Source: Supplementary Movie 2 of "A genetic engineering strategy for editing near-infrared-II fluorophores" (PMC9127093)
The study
The authors engineer fragments and recombinant variants of human serum albumin in yeast, use them as protein coatings for cyanine dyes, and test the dye-protein complexes as second near-infrared window (NIR-II) fluorescent agents in mice.

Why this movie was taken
It is part of the in vivo tests of IR-783@TDIII, a cyanine dye (IR-783) carried by TDIII, a recombinant protein made of three linked copies of albumin domain III. After imaging superficial vessels, the authors turned to deeper ones in the head. A living mouse with a shaved head was injected with IR-783@TDIII and filmed in real time at high magnification (2.5×). The single channel, displayed in cyan, is NIR-II fluorescence; in the general methods, excitation is with an 808 nm laser, detection is with an InGaAs camera, and mice are anaesthetised with isoflurane. A text label appears at the start. The strain, injection route, filter, frame interval, time after injection and scale for this movie are not stated.

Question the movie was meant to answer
Where in the head can fluorescence be seen through skin and skull, how well does it stand out from background, and does it change over time?

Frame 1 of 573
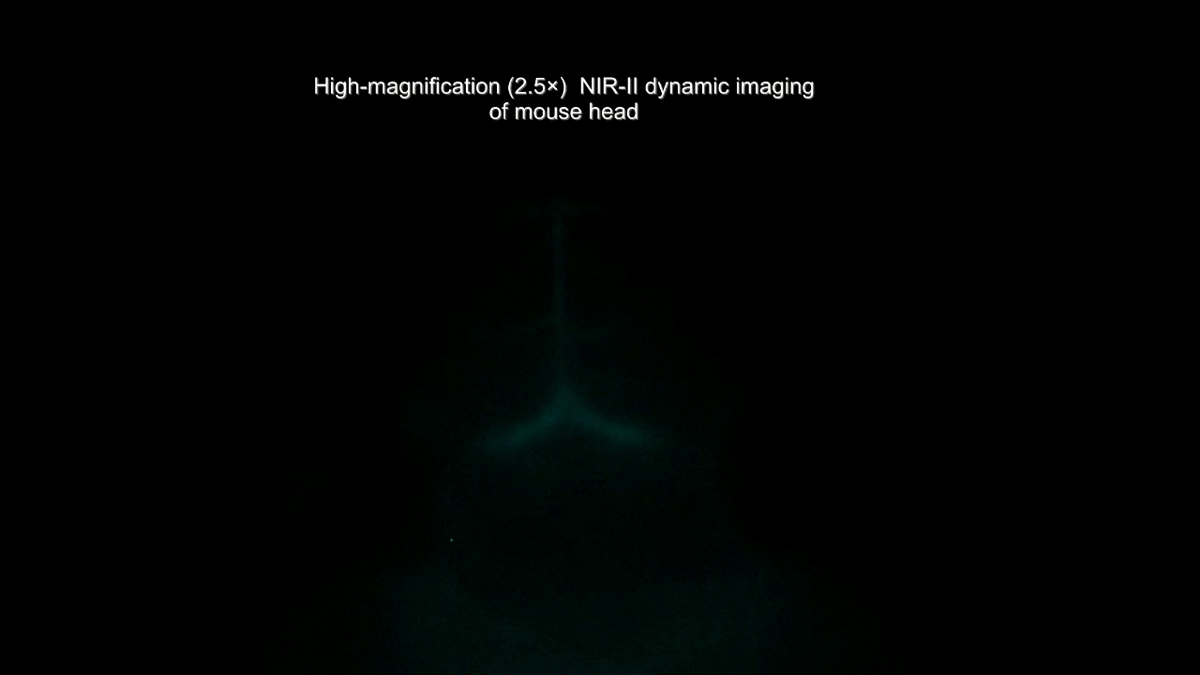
The mouse's dorsal venous sinuses already carry IR-783@TDIII, so the complex has entered the blood and reached the brain's venous drainage. Fluorescence follows the superior sagittal sinus along the midline, which splits at the back of the brain into the two transverse sinuses. A faint crossbar at the front end fits the rostral confluence near the olfactory bulbs, and weak side branches partway along are probably bridging cortical veins.

These dural channels collect blood that has passed through arteries and brain capillaries and send it toward the jugular veins. They are wide, blood-filled and just under the skull, so they should show best through bone and skin, where longer wavelengths scatter less. Binding to albumin-type proteins generally brightens cyanine dyes and slows their escape from vessels, and an intact blood-brain barrier should keep so large a complex out of brain tissue.

The signal is still weak: the tree is barely visible as recorded. After brightening, the transverse sinuses are strongest, the brain on either side of the midline is much dimmer, and the neck glows diffusely without resolved vessels. This may be early filling, but the time since injection is unknown. The movie will test whether vessel signal and contrast rise, hold or fade.

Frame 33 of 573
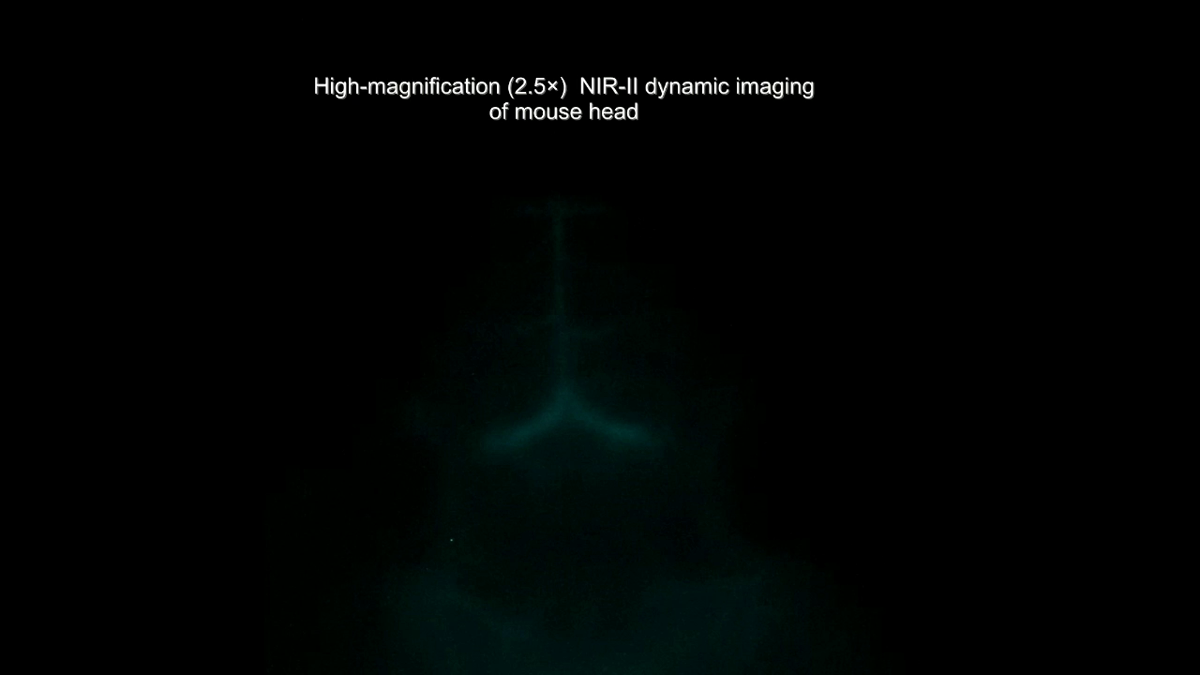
IR-783@TDIII is still building up in the blood of the head. The transverse sinuses and their confluence brighten slowly by about a third, and the dimmer sagittal sinus rises at least as much in proportion. No front of labelled blood moves along any channel; the whole tree was already filled and gains signal together. This fits a rising plasma concentration and supports the earlier guess of early filling. Labelled blood may still be arriving from a slow or continuing injection, or the dose may be mixing and recirculating; a gradual input would show no front either way, so the movie does not separate these. Slow strengthening of dye binding to protein could also contribute.

Tissue outside the brain gains signal too. The neck and shoulder region brightens, most clearly on either side of a darker midline, probably from blood in muscle and skin capillaries, which are leakier than brain capillaries. A faint haze also grows just behind the confluence, over the cerebellum; it may be small unresolved vessels or light scattered from the sinuses, so it is not evidence of leakage into brain. Near-black compression blurs such weak detail.

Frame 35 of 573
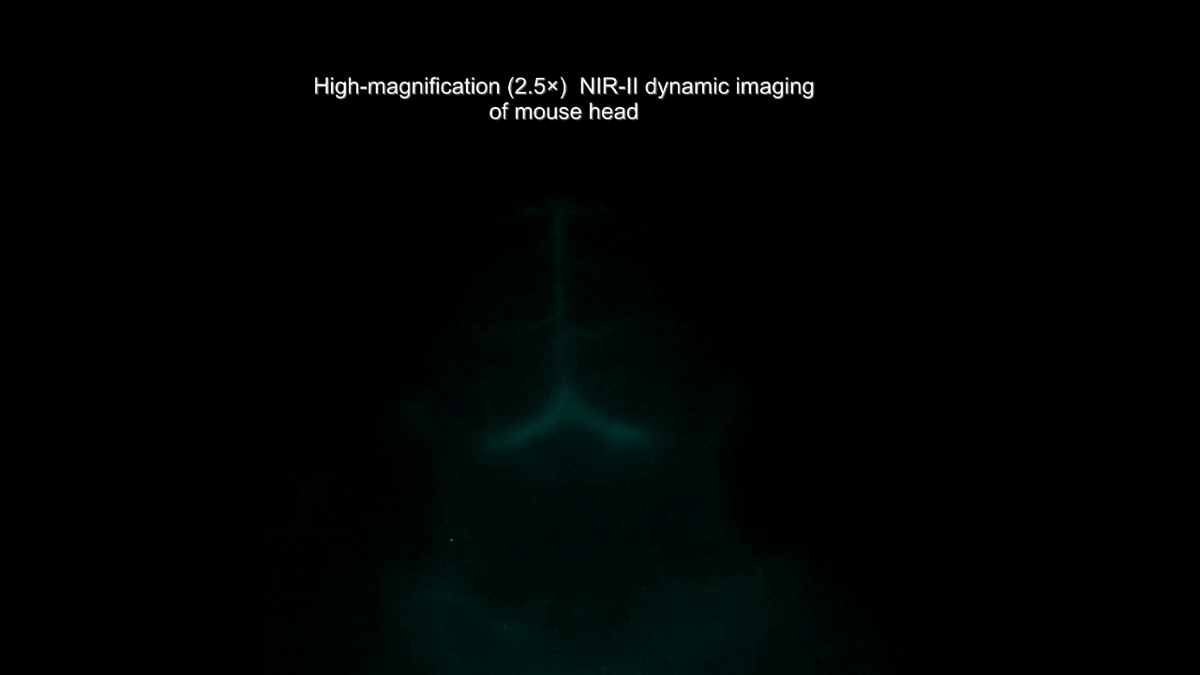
The mouse's dural venous sinuses hold essentially the same IR-783@TDIII signal over these two frames. The transverse sinuses and their confluence keep their shape and nearly their brightness, and no labelled front enters or leaves. The step is simply too short for the slow rise in plasma dye to show, so it says little about how well the complex is mixed.

The side branches joining the sagittal sinus, probably bridging cortical veins, and a faint oblique line in the neck tissue become slightly clearer in the last frame. The line could be a superficial vein or a skin or muscle boundary. Because these details sharpen abruptly while the large sinuses stay steady, a refresh in video compression is more likely than new filling. The haze over the cerebellum does not grow, so there is still no evidence that complex is leaking into brain tissue.

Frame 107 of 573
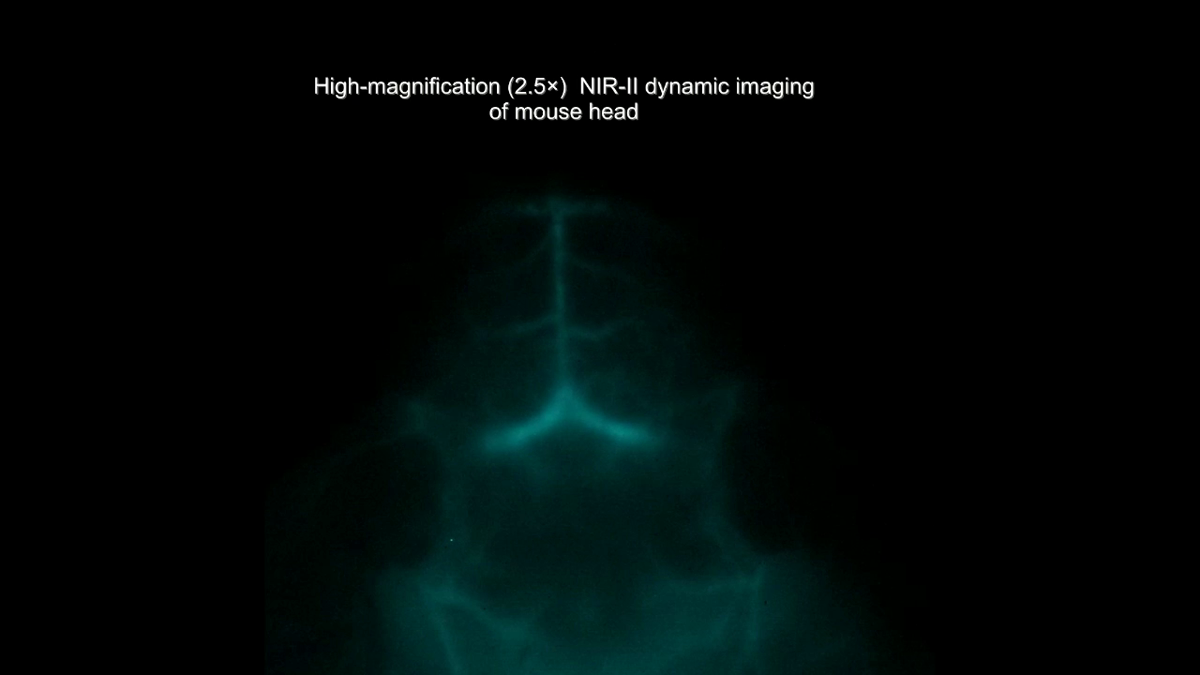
The blood of the head now carries much more IR-783@TDIII, and the rise is faster than before, with no sign of a plateau. The transverse sinuses, confluence, sagittal sinus and neck all reach nearly three times their level at the start of this stretch, without a moving front. This again fits rising plasma concentration, from continuing inflow of labelled blood, mixing, or both, though stronger dye-protein binding or a change in excitation could contribute.

The bridging veins now emerge clearly as paired branches joining the sagittal sinus, including a fainter pair toward the nose. They are narrower and hold less dye than the sinuses, so they probably crossed the detection limit later rather than filled later. In the neck, the oblique line becomes a branching network on both sides, so it is probably superficial veins, not merely a tissue boundary. Tissue at the ear bases also emerges.

Haze behind the transverse sinuses grows in two patches, but in proportion to the sinuses, which fits small vessels or scattered light. Brain tissue beside the midline also rises in that same proportion and stays much dimmer than the sinuses, as blood inside its vessels would, so leakage is not evident.

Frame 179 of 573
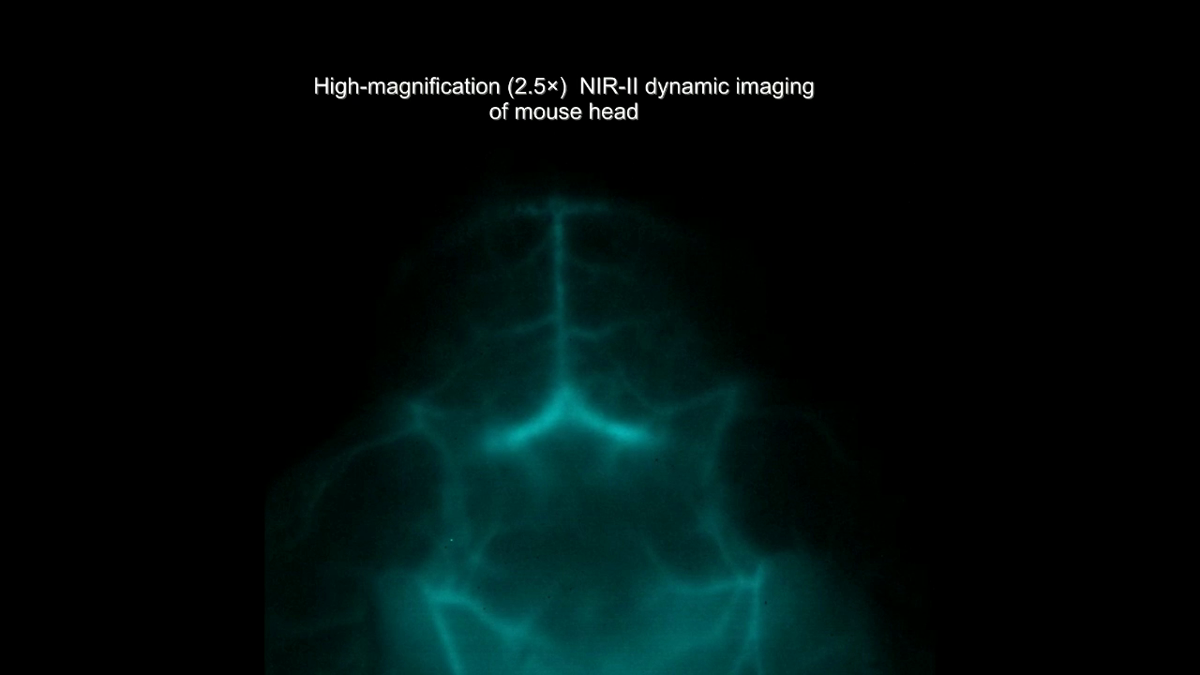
Blood outside the skull is now gaining IR-783@TDIII proportionally faster than the brain's venous drainage. The transverse sinuses brighten gradually, by about two fifths, and the sagittal sinus by about a third, while the neck veins gain about three quarters and go from faint bands to well-defined branching vessels. What looked like ear-base tissue resolves into probable auricular veins, with branches running out into the ears and a thin one toward the end of a transverse sinus.

Brain blood flow is high, so its sinuses probably approach plasma concentration early, while slower-perfused skin, ear and muscle catch up. A uniform excitation change would scale everything alike, so it cannot easily explain this alone, though dim vessels crossing the display's black level would exaggerate the difference. No front runs along any vessel.

The neck's diffuse glow also rises, from capillary blood, scatter or some leakage; the sharpening veins show much complex is still intravascular. The cerebellar patches now gain somewhat faster than the sinuses but more slowly than the neck, as expected if part of their light comes from muscle or scalp lying over the skull. Brain tissue beside the midline rises only as much as the sinuses, so leakage into brain remains unsupported.

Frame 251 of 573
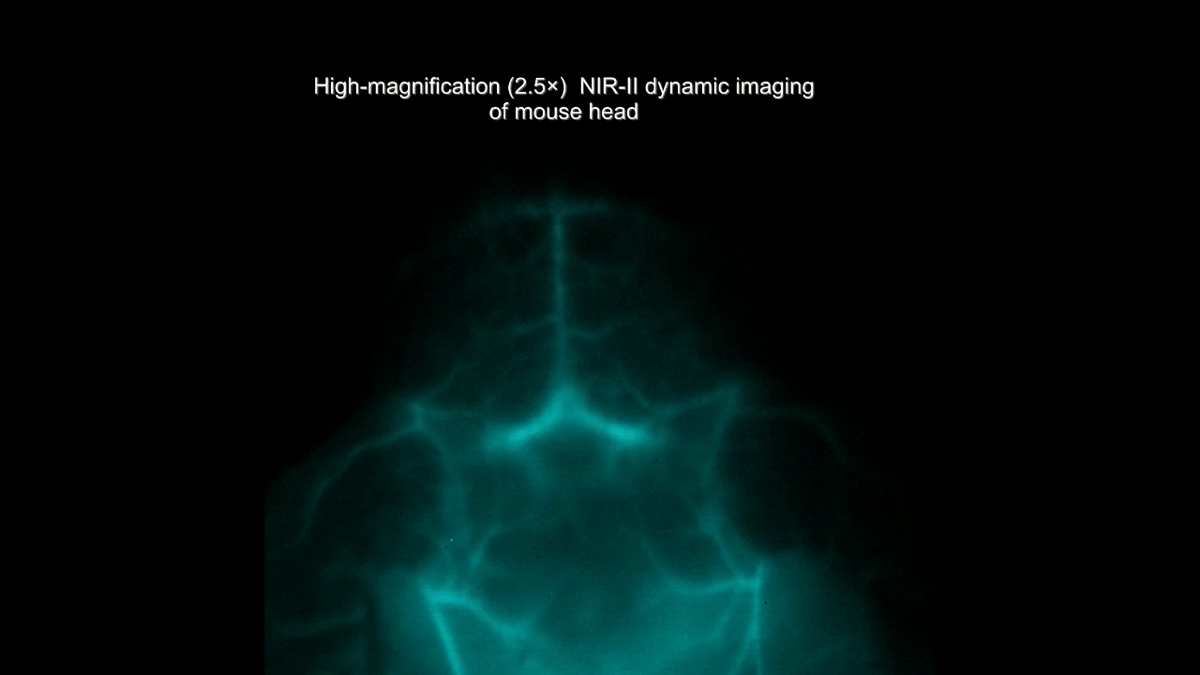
The brain's venous drainage passes its peak of IR-783@TDIII and begins to lose signal, while blood outside the skull keeps filling. The sinuses brighten by roughly a tenth, peak near frame 210, then fall back to about where this stretch began. Brain tissue beside the midline and the bridging veins turn slightly first, the sagittal sinus and confluence next and the transverse sinuses last. That is the order in which blood drains, although only about 15 frames separate first from last. Meanwhile the neck veins gain about a quarter, the probable auricular veins more, and the neck's diffuse glow about a fifth.

Opposite trends argue against a uniform change in excitation or dye brightness. In mice given a bolus of indocyanine green, the cerebrum also peaks before large veins and skeletal muscle (PMC3485229). So the sinuses here have probably passed the crest of the incoming dye, which then dilutes as it recirculates and spreads into slower-perfused skin and muscle, with some perhaps leaking from their capillaries; clearance could add to the decline.

The cerebellar patches strengthen and then hold while the sinuses fall, and look more streak-like. That suggests overlying scalp and muscle or small veins, but depth cannot be resolved here. Brain tissue, by contrast, falls with the sinuses, as dye confined to blood would, so leakage into brain remains unsupported.

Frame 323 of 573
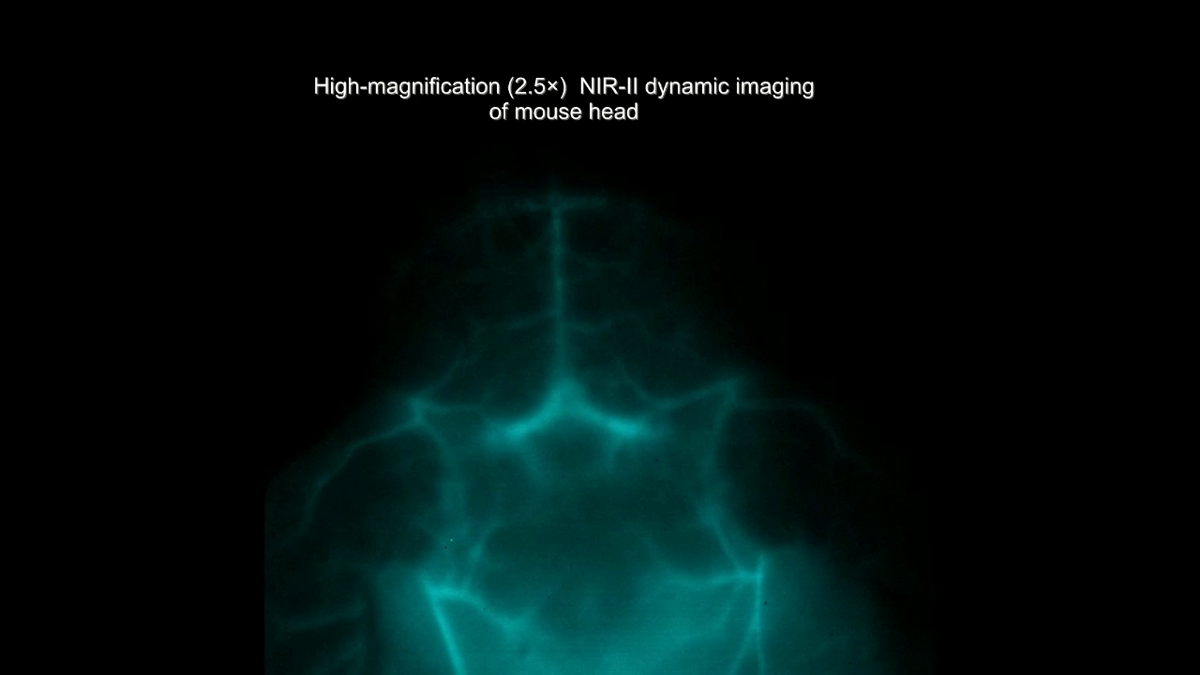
IR-783@TDIII is now close to balanced between the brain's venous blood and the tissues outside the skull. The transverse sinuses and confluence dim only by about a twentieth, and the front of the sagittal sinus and the bridging veins lose slightly more. The neck and auricular veins, which were filling quickly, now barely change, while the diffuse neck glow still creeps up. This slow drift fits a plasma peak already passed, with uptake into slower-perfused tissue nearly complete. Clearance or photobleaching could add to the small sinus decline, and the movie cannot separate them.

The cerebellar patches resolve further into paired narrow streaks running back from the transverse sinuses. This strengthens the reading as veins or overlying muscle and scalp vessels, since leaked complex should spread rather than sharpen. Brain tissue beside the midline stays dark and fades slightly with the sinuses, so the blood-brain barrier shows no sign of failing.

The mouse breathes steadily: every 12 frames or so the two sides of the neck spread briefly apart and the skull is tugged slightly tailward, then both return. At the end the head and neck shift toward the nose by several times that amount, the skull a little farther than the neck, so this is more likely a change of posture or support than an ordinary breath; it softens the thinnest veins.

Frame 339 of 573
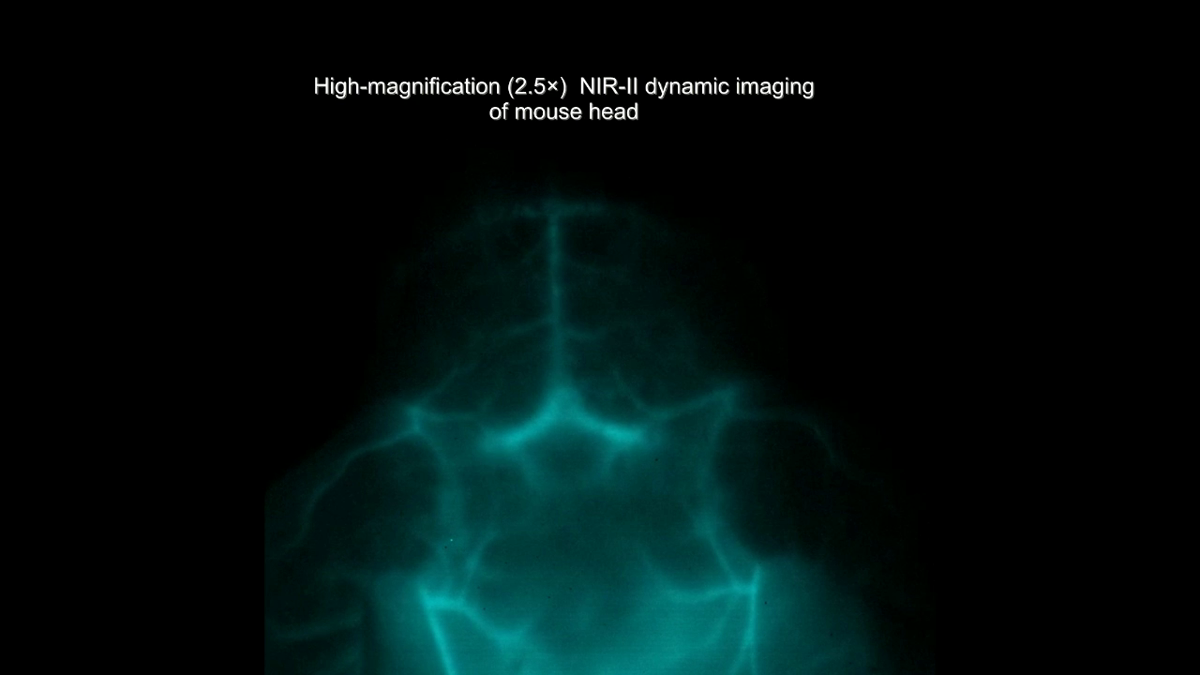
The mouse's head and neck are shifting position, while the distribution of IR-783@TDIII in its blood stays about the same. The vessels slip tailward, partly recover, then slip back again, ending tailward of where they began. The neck veins move roughly half again as far as the front of the sagittal sinus, which suits the chest or shoulders tugging the neck and carrying the head along. The shift is several times larger than the small tug that comes with each breath and is not undone within one breath. A sigh under isoflurane is possible, but a slip of posture or a nudge is at least as likely.

The transverse sinuses, bridging veins and probable auricular veins keep their pattern, with no front and no brightness change beyond what motion blur would cause. The neck stays brightly labelled, so the near-balance between brain venous blood and outer tissues persists. The paired cerebellar streaks travel with the sinuses without spreading, so they belong to the head's anatomy, and leakage into brain remains unsupported.

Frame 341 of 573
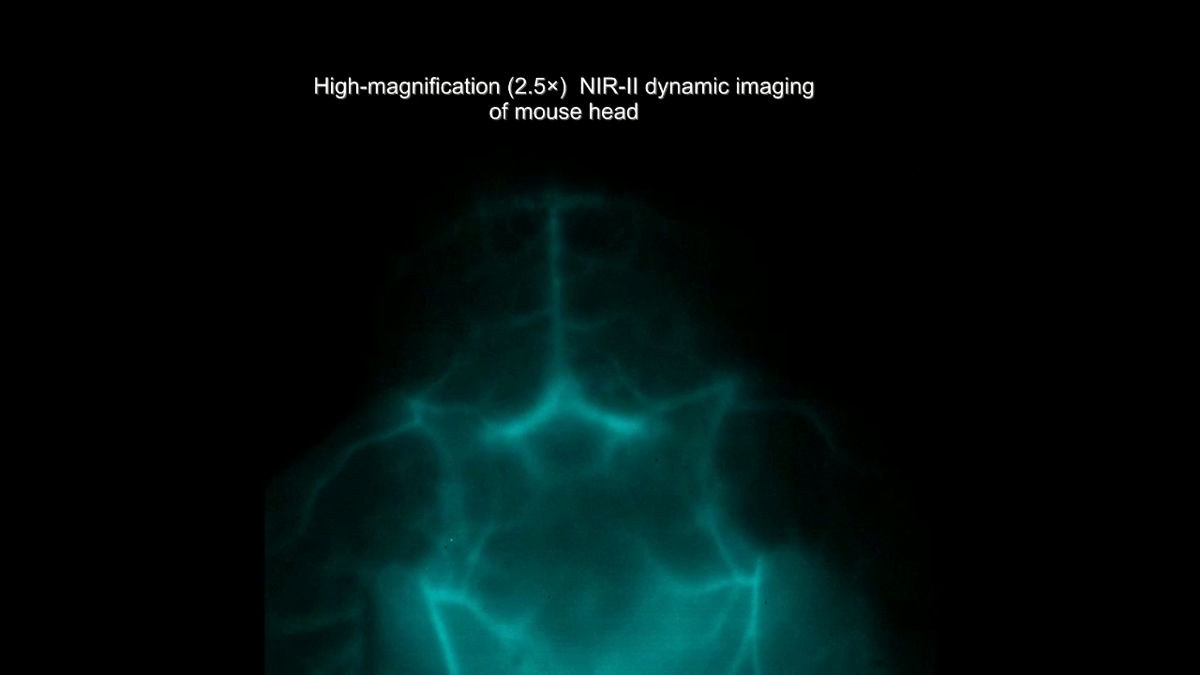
The mouse's head and neck now swing back toward the nose, reversing the tailward slip of the last note. The confluence and the front of the sagittal sinus move together, so the skull shifts as a rigid whole. The neck veins start at about the same moment but travel only about half to three quarters as far, which does not fit a chest stroke driving the neck most. The move is also many times larger than the small tug of each regular breath. A change of posture or an outside push therefore explains it better than breathing alone, though two frames cannot settle the cause.

IR-783@TDIII stays where it was in the circulation. The transverse sinuses, neck veins and probable auricular veins keep their brightness and branching while they move, and the cerebellar streaks travel with the sinuses. The bridging veins look fainter, but blur during movement or compression explains this better than dye leaving only the thinnest vessels within two frames.

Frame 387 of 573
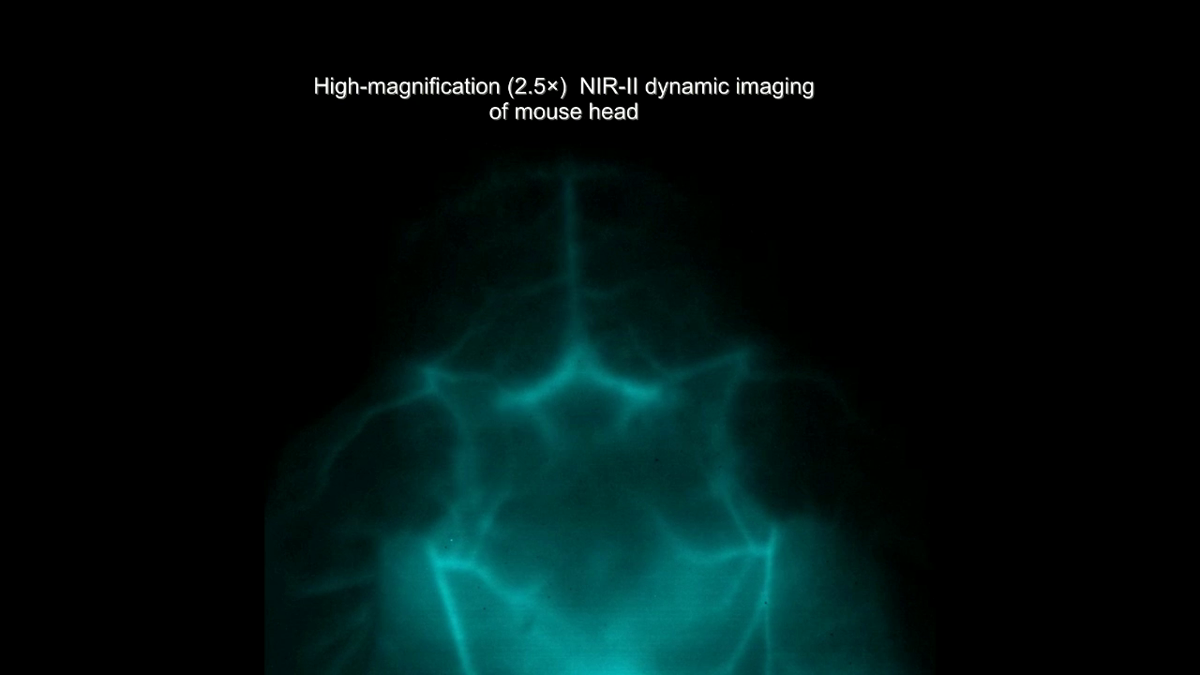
The mouse's head and neck creep toward the nose and slightly to one side, mostly in one direction, slowing near the end without a comparable return. The confluence and front of the sagittal sinus move by the same amount and the neck veins by somewhat less, while specks in the image stay fixed, so the animal or its support moved under the camera. Slow settling or a gentle push on the body explains this net shift better than breathing, though breathing may ride on top.

IR-783@TDIII shows no new redistribution. The transverse sinuses and neck veins stay bright. The rostral confluence, bridging veins and auricular veins fade, but moving within uneven laser light, blur or compression could explain this as well as falling plasma dye. The cerebellar streaks keep their shape and place behind the sinuses, again giving no sign of leakage into brain.

